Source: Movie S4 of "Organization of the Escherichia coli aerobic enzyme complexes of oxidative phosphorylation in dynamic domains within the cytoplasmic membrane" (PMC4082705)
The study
The authors fuse fluorescent proteins to the enzyme complexes of aerobic oxidative phosphorylation in Escherichia coli, at their own places in the chromosome so that the proteins are made at normal levels, and look at where the complexes are in living cells.

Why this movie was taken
It is one of four live recordings, each of a strain with a different labelled complex. This one should be strain BW25113 atpB-egfp, in which eGFP is attached to subunit a of the FoF1 ATP synthase, a complex of the cytoplasmic membrane. Grey level reports eGFP fluorescence. Cells were grown in minimal medium at 30°C and imaged by TIRF microscopy, which excites only a thin layer next to the coverslip. Single panel, 52 frames of 72 by 81 pixels; no clock or scale bar is visible, and the frame interval is not stated. No deliberate spot bleaching is described for this set of movies.

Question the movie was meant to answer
How is the labelled complex distributed in the membrane of a living cell, and does that distribution change with time?

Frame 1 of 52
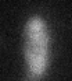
This is a single rod-shaped *Escherichia coli* cell, whose respiratory chain pumps protons out across the cytoplasmic membrane. FoF1 ATP synthase lets them back in: protons pass between subunit a and the c-ring of membrane-embedded Fo, turning a rotor that drives ATP synthesis in F1 on the cytoplasmic side. If the strain is atpB-egfp, each assembled complex carries one subunit a and so one eGFP, made at roughly native levels; any unassembled subunit a would glow too. Because protons are the shared intermediate, the synthase need not touch the pumps, so its arrangement in the membrane is an open question: uniform, or gathered in patches, and fixed or mobile?

At the start, the cell has labelled synthase along its whole visible length, but unevenly. Signal is stronger in broad zones toward both ends and weaker across the middle, with no isolated, sharply bounded clusters. The ends normally curve away from the coverslip, so simple TIRF geometry would tend to dim them; the enrichment is therefore probably real, although a tilted or bent cell could contribute. The finest grain is near pixel size and could be camera noise. One frame cannot show whether the complexes move; later frames will test whether these zones persist, shift or exchange material.

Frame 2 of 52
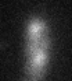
The labelled synthase is rearranging within the membrane: the two broad zones have given way to two tighter patches, one near the upper end and one in the lower half, off the cell's long axis. The lower patch peaks closer to midcell than the earlier zone did, while its former area toward the lower end has dimmed. Weaker signal still fills the membrane between and around them, so only part of the population is concentrated.

Local gain alongside nearby loss fits existing complexes moving laterally better than new synthesis, which should not deplete neighbouring membrane. Bleaching alone could dim the surroundings but not brighten the patches, unless display contrast changed. The cell's outline stays nearly in place, arguing against simple drift, though slight rolling or tilting in the TIRF layer could still contribute. The patches are probably transient groupings of mobile complexes; one step cannot separate diffusion from directed movement, and no speed can be given without the frame interval.

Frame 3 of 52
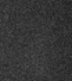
The labelled synthase cannot be followed here: the cell's whole fluorescent pattern, both patches and the dimmer membrane between them, is lost in one step, leaving a grainy field that grades gently from one side to the other. This is unlikely to be a response of the complexes. Lateral diffusion would redistribute the signal within the cell, and degradation of a stable membrane complex should not erase every region at once.

The background is more than twice as bright as before, so light is still reaching the camera although the cell is not being imaged. In the companion recording of this strain made for photobleaching, the third frame is the laser pulse. This blank frame at the same step is therefore probably the pulse slot of the same imaging sequence, with stray light but no pulse visibly centred on this cell. Lost focus or the cell leaving the thin excited layer is less likely, though not excluded.

If the same cell returns at similar strength, bleaching and protein loss can be set aside; a persistently dim or partly erased cell would mean that a pulse reached it. This frame says nothing about patch lifetime.

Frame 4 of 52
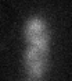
The labelled synthase was still in the membrane all along: the whole rod reappears at much the same place, against a dark background again. Across the gap the cell loses about a tenth of its signal, no more than it lost between frames 1 and 2. The blank frame was therefore an interruption of imaging, not removal of the complexes, and any laser pulse fired then did not erase a part of this cell. The lower half did dim more than the upper, by about a fifth, which patch movement could produce but a weak stray pulse could too.

The synthase is now spread more continuously along the cell. The upper end remains rich, but midcell, the weak zone at the start, now carries strong signal on one flank; below it a weaker band crosses toward the other flank and on to the lower end. The two separate patches of frame 2 have not persisted as such. That favours loose, changing enrichments of mobile complexes over fixed clusters, probably with lateral diffusion mixing them. The winding outline is too blurred and brief to call a helix, and a change in cell tilt across the gap could also alter the pattern.

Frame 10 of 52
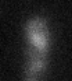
The labelled synthase keeps regrouping, and its enrichments come and go without settling. Patches at the upper end, the flank near midcell and the lower end (frame 5) give way to one dominant upper patch, then to an oblique band with a separate lower patch. By frame 10 the strongest signal lies in one broad patch just above midcell, nearly twice the cell's average, while the upper end and lower half are dimmer but still labelled. The lower region brightened again in frames 7 and 8 before fading, so bleaching alone cannot explain the pattern.

The region just above midcell is enriched repeatedly, but its patch changes shape and merges with the upper one. Free diffusion of very many separate complexes should leave the membrane nearly even, so these swings suggest that the moving units are fewer and carry many complexes each. In other work, E. coli respiratory complexes gather in mobile domains about 100 nm across holding tens of complexes (PMC4276291). A patch this broad, more than half the cell's width, would then be several such domains close together. Rolling or tilting of the cell, bringing different membrane into the TIRF layer, remains an alternative, although the cell does not shift sideways.

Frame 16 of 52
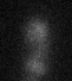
The labelled synthase shifts from one dominant patch to two weaker zones, much like the pattern at the start but with a deeper gap between them. The patch just above midcell persists into frame 11. By frame 12 the strongest signal lies near the upper end, where it stays through frame 13, then broadens back toward midcell. By frame 16 the upper zone is diffuse, the lower half has regained a patch, and the formerly rich midcell region is weak. That region is therefore not a permanent anchoring site.

Patches lasting two frames before moving are more than camera noise. Mobile membrane domains carrying many complexes would fit, as would cell rolling; the abrupt step to frame 12 cannot separate patch travel from dispersal and regrouping. The peaks are dimmer than at frame 10, probably from eGFP bleaching, though a shift away from the TIRF layer could contribute.

The lower zone ends at a narrowing just inside the view, and in frame 13 weak signal rises again beyond it. The lower end is therefore either a pole lying against a neighbouring cell or a constriction between daughters.

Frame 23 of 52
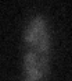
The labelled synthase passes through a nearly even state and then regroups, so its patches are neither permanent nor simply decaying. The two zones of frame 16 tighten in frame 17, with about a third less signal between them than at either peak. The upper one then lies nearer midcell, and by frame 19 it joins a band that winds from one flank to the other. By frame 21 the complexes are almost uniform, yet in frame 22 a compact patch sits on the flank opposite the frame 19 peak, with a second zone in the lower half and a gap between them on that flank. Both have loosened by frame 23.

The cell carries as much total signal at frame 21 as at frame 20, and its upper edge stays sharp, so evenness here means that complexes have spread, not that they were lost or badly out of focus. The next step brightens the cell by a few percent, which rules out bleaching as the only cause. Many complexes probably travel together in mobile membrane domains. The change of flank could mean movement around the circumference, but cell rolling would look similar. The winding band reappears only briefly and with a changed course, which argues against a fixed helical scaffold.

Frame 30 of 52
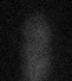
The labelled synthase gathers in the lower half of the cell and stays there longer than any earlier enrichment. In frame 24 it forms a loose band from the upper end along one flank and across toward the other. By frame 25 a broad lower patch dominates while the upper zone weakens. The patch is strongest in frame 26, then fades slowly: the lower half is still clearly richer in frames 28 and 29, and only by frame 30 are the complexes nearly even along the rod.

The lower region gained about half again in brightness between frames 24 and 26, more than the upper half lost, so complexes came from unseen membrane or the lower half moved nearer the coverslip. Bleaching cannot do this. Five frames with nearly the same pattern fit either a slowly dispersing group of domains or a cell that tilted and then levelled.

The labelled rod also looks about a third wider than in frames 14 to 20, because its flanks keep their brightness while the centre line fades. The membrane nearest the coverslip is probably bleaching fastest; a slow change in cell height or excitation depth would look similar. Uniform bleaching would dim patches but would not make them relatively shallower.

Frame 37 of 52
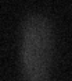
The labelled synthase regroups after its second even state, so that evenness was not an endpoint. Signal shifts toward midcell in frame 31, and by frame 32 it forms an upper patch trailing down one flank. In frame 33 two broad zones flank a weak midcell. The lower zone is the richer one through frames 34 and 35, hugging one flank, and the division loosens in frame 36. By frame 37 the upper end is weak and the former gap is filled, with the signal spread from above midcell downward along that flank.

The refilled gap argues against a lasting barrier at midcell, such as a division site. Simple tilting should favour one end, so it explains the two-zone pattern poorly; rolling of a patchy cell still could. Mobile, loosely held domains remain the likelier reading.

The rod has kept widening: its flanks are about as bright as in frames 9 to 13, while its centre line has lost more than half. Probably the coverslip-facing membrane is bleached fastest and more of what remains lies on the curved sides, which would blur the patches together. A slow change in cell height could do the same.

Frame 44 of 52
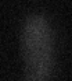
The labelled synthase is still being redistributed, but its enrichments are now shallow, with relative contrast below that of any earlier stretch. The flank signal of frame 37 gives way in frame 38 to a stronger lower half. Frame 39 shows at most a slight dip between upper and lower zones, about a tenth, and by frames 40 and 41 the complexes are close to even along the rod. Frame 42 is richest around and just below midcell. By frame 44 the complexes favour the upper half, with a faint band slanting down to the flank opposite the one enriched at frame 37.

Uniform bleaching would leave relative contrast unchanged, so fading alone does not account for the shallowness. Patches may have loosened, or light from the cell's curved sides may be smoothing them, as the rod stays wide and its centre line no longer stands out. Total signal rises slightly at frames 42 and 43, so the cell or focus probably shifted a little closer to the excited layer.

Mobile, loosely held membrane domains still fit, but the change of flank could equally come from cell rolling. Isolated bright points are best treated as noise, and this stretch adds only weak support for domain movement.

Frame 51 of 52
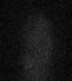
The labelled synthase shifts from the upper half of the cell to the lower half, then loosens again. The upper bias of frame 44 fades through frames 45 and 46 as signal evens out along the rod. By frame 47 the lower half is slightly richer, and at frame 49 it holds a broad enrichment while the upper end is weak. That imbalance is still visible at frame 50, so it is not camera noise, but by frame 51 the complexes are dim and nearly even, with only faint signal along opposite flanks above and below midcell.

Even late in the movie, then, no region keeps the enrichment. At frame 49 the upper end dims while the lower half brightens, which fits complexes moving along the membrane but could equally reflect the cell tilting. Chance grouping of the few fluorescent molecules left is a weaker explanation. With little over a quarter of the starting signal remaining, chance alone should have made the cell relatively patchier, yet its relative unevenness is about the same as in frames 4 to 11. Units carrying many complexes would keep such contrast as they bleach, although glow from the cell's sides could be hiding an increase.

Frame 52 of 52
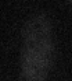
The labelled synthase dims abruptly in the upper half in this last step: that half loses about a third of its signal while the lower half stays almost unchanged. The total falls by about a fifth, a larger drop than between any other recent frames, and nothing brightens in return. This is not simple movement from one visible end to the other. The upper half has probably tilted away from the coverslip, or complexes there have passed to membrane that is not excited; bleaching should not favour one half.

Over the whole movie, labelled complexes occupy the visible membrane throughout, but unevenly, and no enrichment keeps its place. Most patterns last one or two frames; the longest lasted about five. This argues against both a fixed scaffold and a constantly uniform distribution. Loose, mobile membrane domains fit best, though cell rolling or tilting was never excluded. TIRF also misses the membrane facing away from the coverslip, so patches may have exchanged complexes with membrane we cannot see. The overall dimming, to about a fifth of the start, probably reflects eGFP bleaching rather than synthase loss. The movie shows location only, not whether patches affect ATP synthesis.

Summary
In respiring *E. coli*, membrane pumps export protons, and FoF1 ATP synthase uses their return through subunit a and the c-ring to make ATP. If the strain is atpB-egfp, eGFP on subunit a marks the synthase in the membrane near the coverslip. Times are frame numbers because the interval is unknown.

The complexes occupied the whole visible cell, but unevenly. Two broad zones at frame 1 became tighter patches at frame 2. Frame 3 is blank, probably the laser-pulse slot of the imaging sequence, since the strain's bleaching recording has its pulse at the same frame; this cell was not visibly bleached by it. A winding pattern followed at frame 4. One patch above midcell dominated at frame 10, and two zones at frames 16 and 17. The signal was nearly even at frame 21, regrouped at frame 22, gathered in the lower half from frame 25 to 29, and evened out by frame 30. Shallower regrouping followed, with two zones at frames 33 to 35 and a lower enrichment at frames 49 and 50. Fluorescence fell to about a fifth of its start by frame 52, probably through eGFP bleaching, and the last step dimmed mainly the upper half. From about frame 21 the rod also looked wider, because its flanks kept their brightness while its centre line faded.

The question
The movie answers this partly. Labelled synthase is spread unevenly through the visible membrane, in broad, loosely bounded enrichments over a weaker continuous signal, and the pattern changes with time, usually within one or two frames. The changes are several times larger than camera noise. Frames 1, 2, 4, 10 and 17 show this best, because the signal is still strong. Frames 21 to 22 and 30 to 33 show regrouping after near evenness, which bleaching alone cannot produce. No region stays enriched, which argues against fixed sites. Mobile membrane domains are my preferred inference, and other work finds respiratory complexes in mobile domains about 100 nm across (PMC4276291), too small to be resolved singly here. Cell rolling, tilting or a slow change in cell height could contribute. Without a frame interval, I cannot give speeds, and after about frame 37 the evidence is weaker.

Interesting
1. Enrichments rebuild after near-even states (frames 21 to 22 and 30 to 33), and relative unevenness does not grow as most eGFP bleaches. Chance among ever fewer single molecules should make it grow, so complexes may move in groups. Confidence is moderate, because glow from the cell's sides could hide an increase. In the paper's bleaching recording of this strain, the bleached end climbed from about a tenth to over four tenths of the other end's brightness by frames 17 to 22, which supports movement along the membrane. Faster imaging alongside a uniform membrane marker would separate synthase movement from cell motion.

2. A weak midcell zone separates two richer ones at frames 1 to 2, 16 to 18, 22 and 33 to 35, and fills each time. It could reflect a passing influence of nucleoid or membrane organisation, or chance. Confidence is low. Co-imaging DNA and FtsZ, and counting such states against simulated random patches, would test this.

3. Between about frames 9 and 43 the centre line loses more than half its signal while the flanks lose little. TIRF bleaches the coverslip-facing membrane most, so exchange with the cell's sides may be too slow to even out the loss; a slow rise of the cell or deeper excitation would look similar. Confidence is low. Pausing illumination and checking whether the centre line recovers, with a refocused widefield image of the far side, would distinguish these.

